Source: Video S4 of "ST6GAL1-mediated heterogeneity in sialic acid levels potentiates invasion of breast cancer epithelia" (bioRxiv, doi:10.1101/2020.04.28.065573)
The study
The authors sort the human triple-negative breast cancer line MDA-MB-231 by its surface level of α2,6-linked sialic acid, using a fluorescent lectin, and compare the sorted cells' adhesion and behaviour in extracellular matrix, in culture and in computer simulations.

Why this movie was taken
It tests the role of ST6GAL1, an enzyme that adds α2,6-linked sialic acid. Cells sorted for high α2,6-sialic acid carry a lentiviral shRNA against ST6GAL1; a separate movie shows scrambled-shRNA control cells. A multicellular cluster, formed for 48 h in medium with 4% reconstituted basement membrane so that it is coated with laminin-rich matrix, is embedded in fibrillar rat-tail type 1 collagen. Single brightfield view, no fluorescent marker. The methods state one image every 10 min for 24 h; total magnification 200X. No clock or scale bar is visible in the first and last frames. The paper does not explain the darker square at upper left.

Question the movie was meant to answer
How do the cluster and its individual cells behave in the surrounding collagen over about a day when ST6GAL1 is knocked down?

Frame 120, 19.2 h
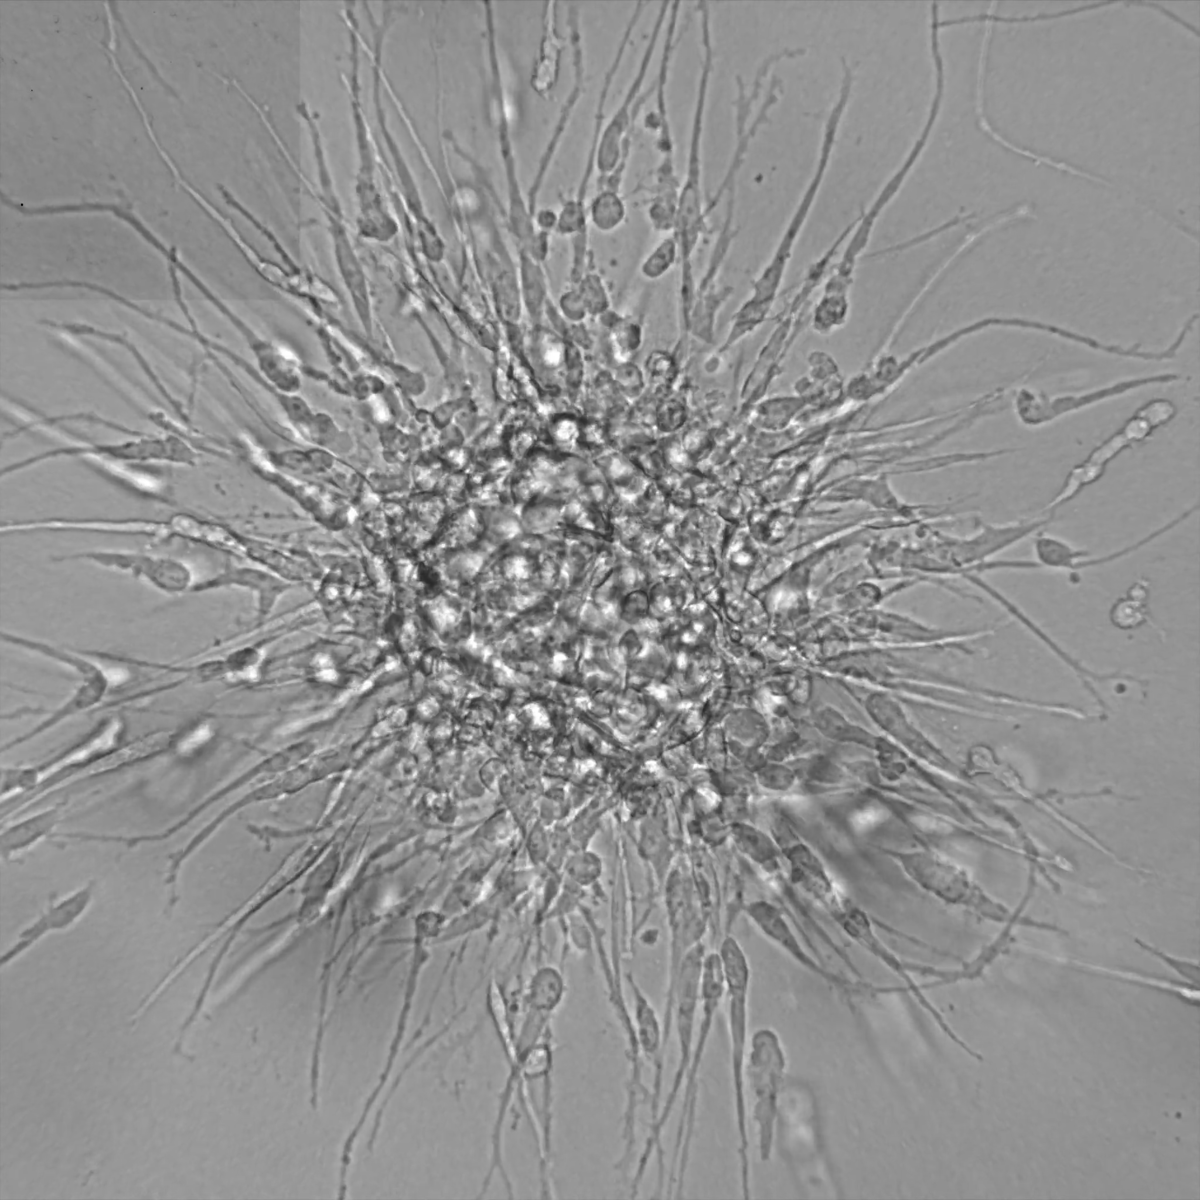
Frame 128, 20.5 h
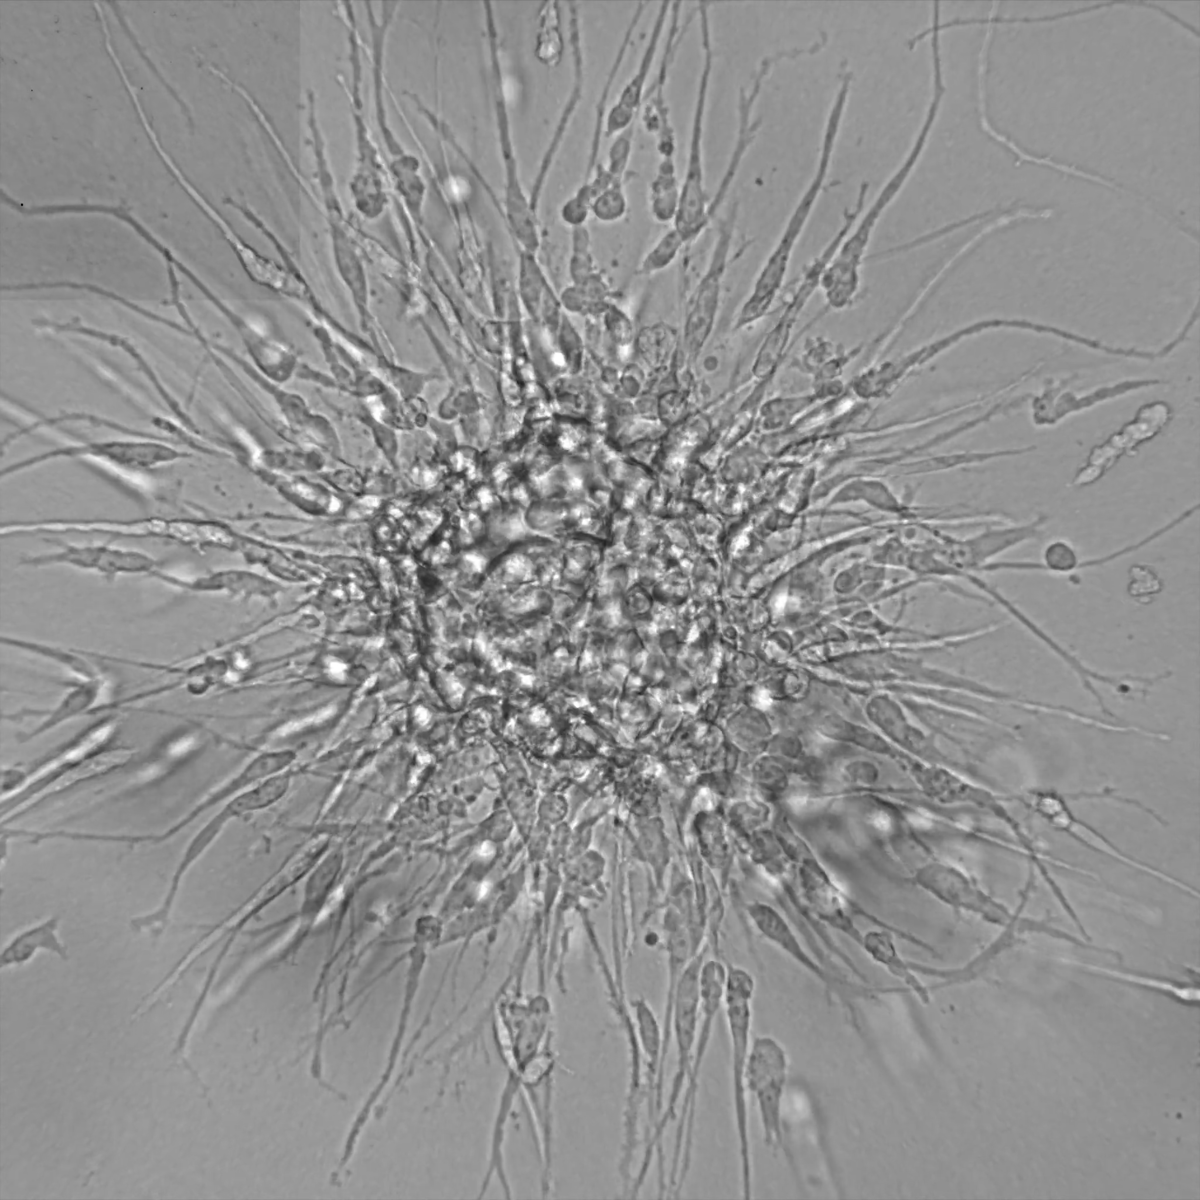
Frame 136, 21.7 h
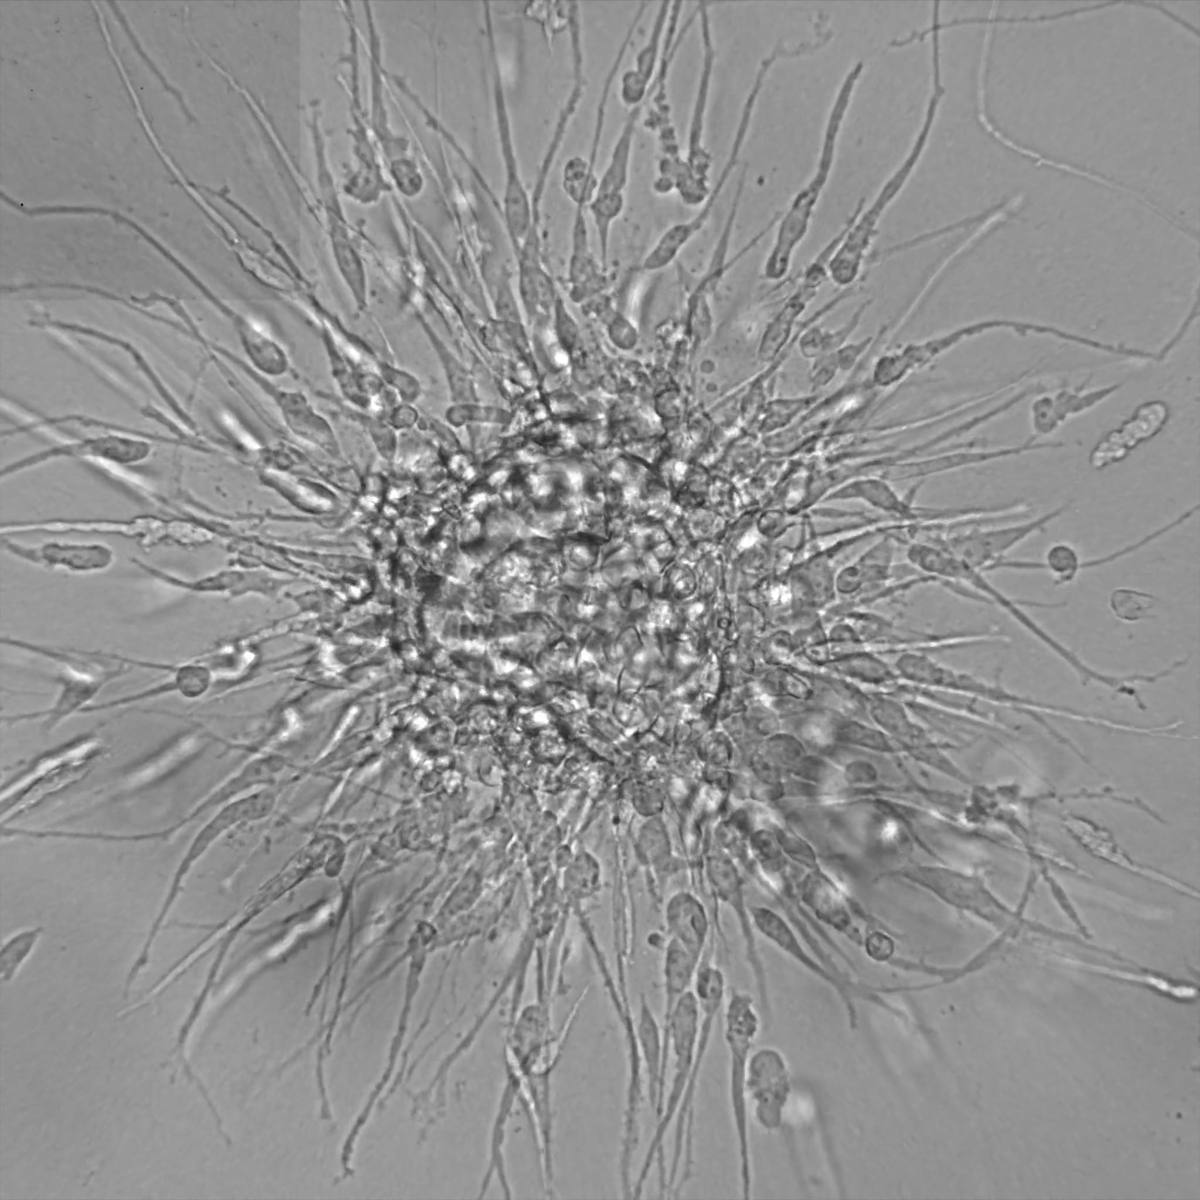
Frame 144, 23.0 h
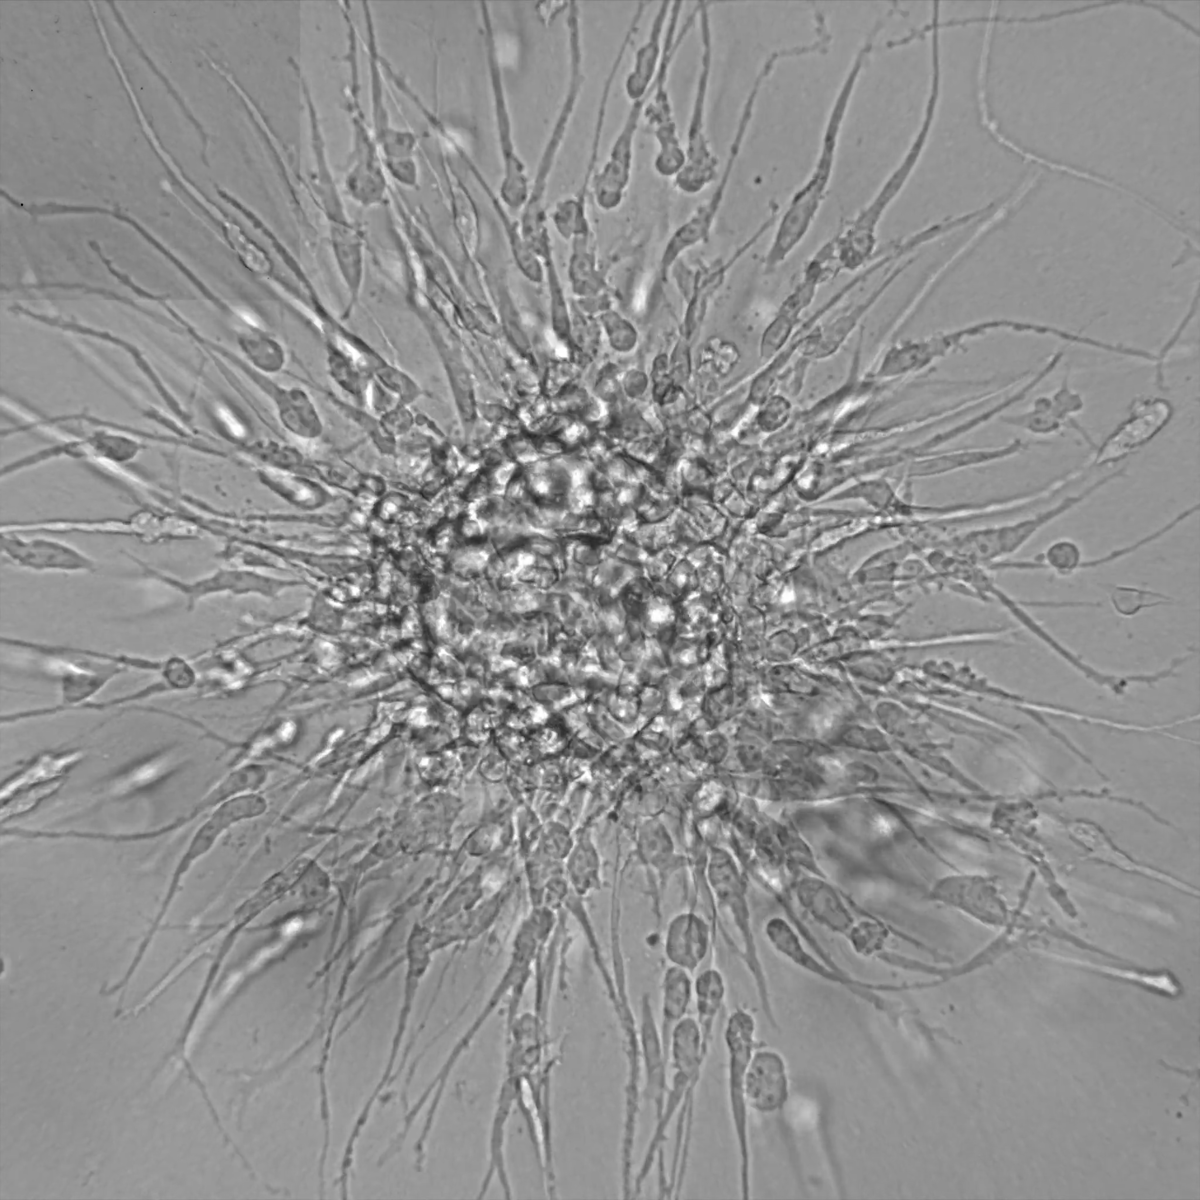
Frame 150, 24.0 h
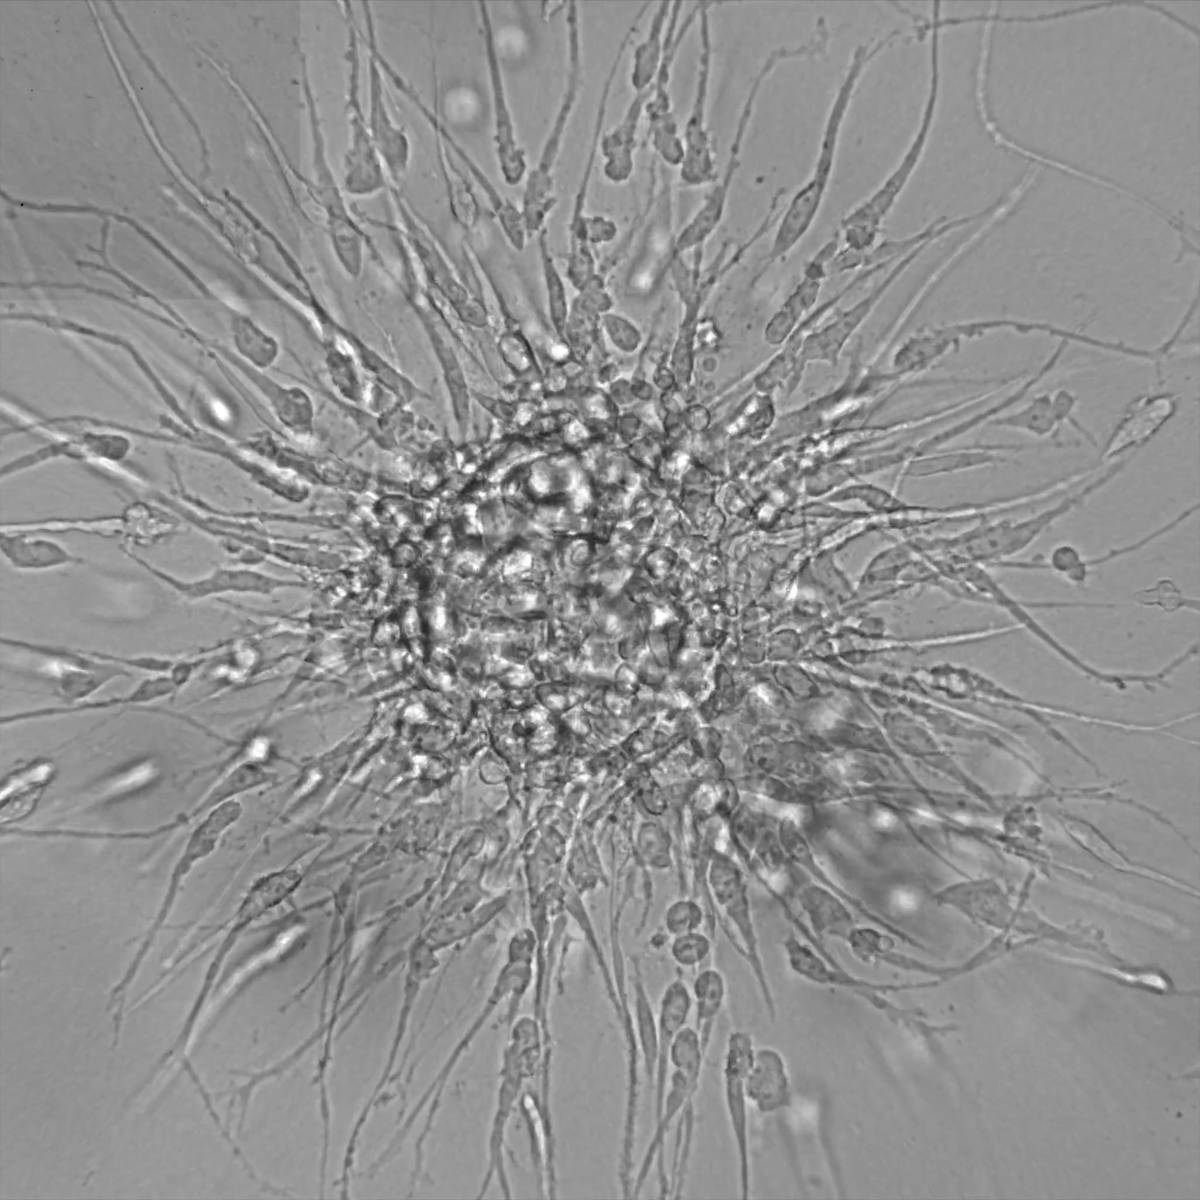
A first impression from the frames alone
A contracted, beaded cell keeps a straight rod shape, then becomes tapered again. Seen: after withdrawing its cluster-side process by 19.8 h, the incoming cell becomes a short rod with lobes in series along its length. It stays straight for about two hours, then looks smoother and tapered by 23.0 h. Known: a cell that loses its grip in an open gel usually rounds up, as the nearby forked-arm cell does. Inference: the collagen may confine this cell in a channel it made or entered, so that cortical contraction pinches or blebs it along the channel instead of rounding it. This would be a contracted state that keeps the migration axis without obvious protrusions. Alternatives are residual grips at both ends, transient stress, or two overlapping cells.

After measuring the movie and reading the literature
A retracting cancer cell stays rod-shaped, not round
One breast cancer cell in collagen pulled in its long front arm over about two and a half hours and became a lumpy rod about three times longer than wide, while another retracting cell in the same movie rounded up; why the rod kept its shape cannot be told from this movie.

What cannot be tested comes first. The movie shows neither collagen nor the cell's contractile machinery, so whether a channel confined this cell, and whether contraction shaped it, stays open. The one available test, whether the waist of the rod is fixed in the gel, fits the gel and the cell equally well.

What is seen is a single event. A long cancer cell enters from the right and reaches a thin arm towards the cluster. The arm separates from a neighbour's process at about frame 123 and is drawn in until frame 136. The long axis falls from 214 px at frame 108 to 102-106 px at frames 136-142, while the short axis ends at about 36 px, so the cell remains about three times longer than wide and keeps its axis. The front slides in while a granule in the body stays in place. The far end moves little during this time, but it had advanced before and drifts back after, so it is not a permanent anchor.

This is not the rule. Of four retracting cells that I followed, chosen by eye, one became a free rod. Another in the same movie rounded into an oval, the forked-arm neighbour became compact, and one in the scrambled control kept a straight beaded arm with a round head.

Several details of the first reading do not hold. Withdrawal ended about two hours later than stated. The rod put out side spikes and a forked front protrusion, which argues against solid walls. Texture did not become measurably smoother. My own first taper measurement was also too strong, because its window stayed fixed while the tip receded. Scaled to cell length, front/rear width ratio goes from 0.84-0.94 in frames 134-143 to 0.56-0.78 in 144-150, partly because a side protrusion at the far end widens the mask; the front half hardly narrows. Processes of neighbouring cells reach the tip at 141-144, just before this. That is a coincidence in one cell, not a cause.

The likely explanation is ordinary front retraction with a partly held body. Beaded elongated cells or arms appear in all three other movies, including the control, so beading is not specific to ST6GAL1 knockdown.

The preprint plots spread, counts and velocity, and its Figure 5B crops elsewhere; Figure 3C shows beaded cells without comment. The nearest paper opened reports elongation-contraction cycles of this cell line in microchannels. One free beaded rod in a collagen gel is a small addition to that.

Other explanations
(a) Collagen channel moulds and pinches the cell (about 20%). For: straight fixed axis, aspect ratio about 3, and elongated cells in collagen can be laterally confined (PMC4872764). Against: side spikes enter the gel, a side protrusion forms at the far end late, and another cell in the same gel rounded. Undecided: the waist lies at 67-85 px in the gel frame in frames 127-142, but also at about 0.55-0.61 of cell length.
(b) Grips at both ends (about 10%). A front grip does not fit the inward sliding of the tip in frames 126-136; pulling by arriving processes remains possible for 142-150.
(c) Two overlapping cells (about 4%). Against: one outline back to a single long cell.
(d) Dying cell or fragments (about 4%). Against: re-extension, spikes and reshaping to the end.
(e) Elongated mitosis (about 2%). Against: no cleavage by the end; DNA not visible.
(f) Drift or focus artefact of the shortening: rejected, shift 0.6 px or less and neighbours stay sharp.

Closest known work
Nearest: PMC7985374 (passages opened): MDA-MB-231 in microchannels migrate with static length or by elongation-contraction cycles. Same: same cell line, contraction along the long axis. Differs: fabricated walls; beaded rods not mentioned in the passages read. Left as new: only one example of a free beaded rod in collagen gel.
PMC4872764 (passages opened): MDA-MB-231 and HT1080 stay elongated through mitosis in collagen because of local confinement. Same: elongated where rounding is expected. Differs: mitosis; collagen imaged.
PMC6853323 (passages opened): MDA-MB-231 in collagen switch among round, pseudopodial, adherent and amoeboid forms; blebbing rare. Differs: no retraction to a rod in the passages read.
PMC9110550 (passages opened): HT1080 adapt shape to collagen tracks, pushing or pulling on walls. Differs: laser-made tracks.
PMC8423822 (passages opened): melanoma cells mix mesenchymal and bleb-based features in channels. Differs: cell type, channels.

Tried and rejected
Fixed-window taper measure: replaced by length-scaled windows because the receding tip biased it. Waist position as a pinch-point test: undecided. Automatic side-spike detection: unusable. Reuse of the vacated arm path by the arriving process: paths lie about 10-15 px apart by eye and meet only near the tip, so not shown. Automatic outline of the rounding cell: merged with neighbours; followed by eye instead. First whole-stack script ran out of memory. Searches on pearling gave theory or unrelated systems; general contact-inhibition papers were found but not opened.

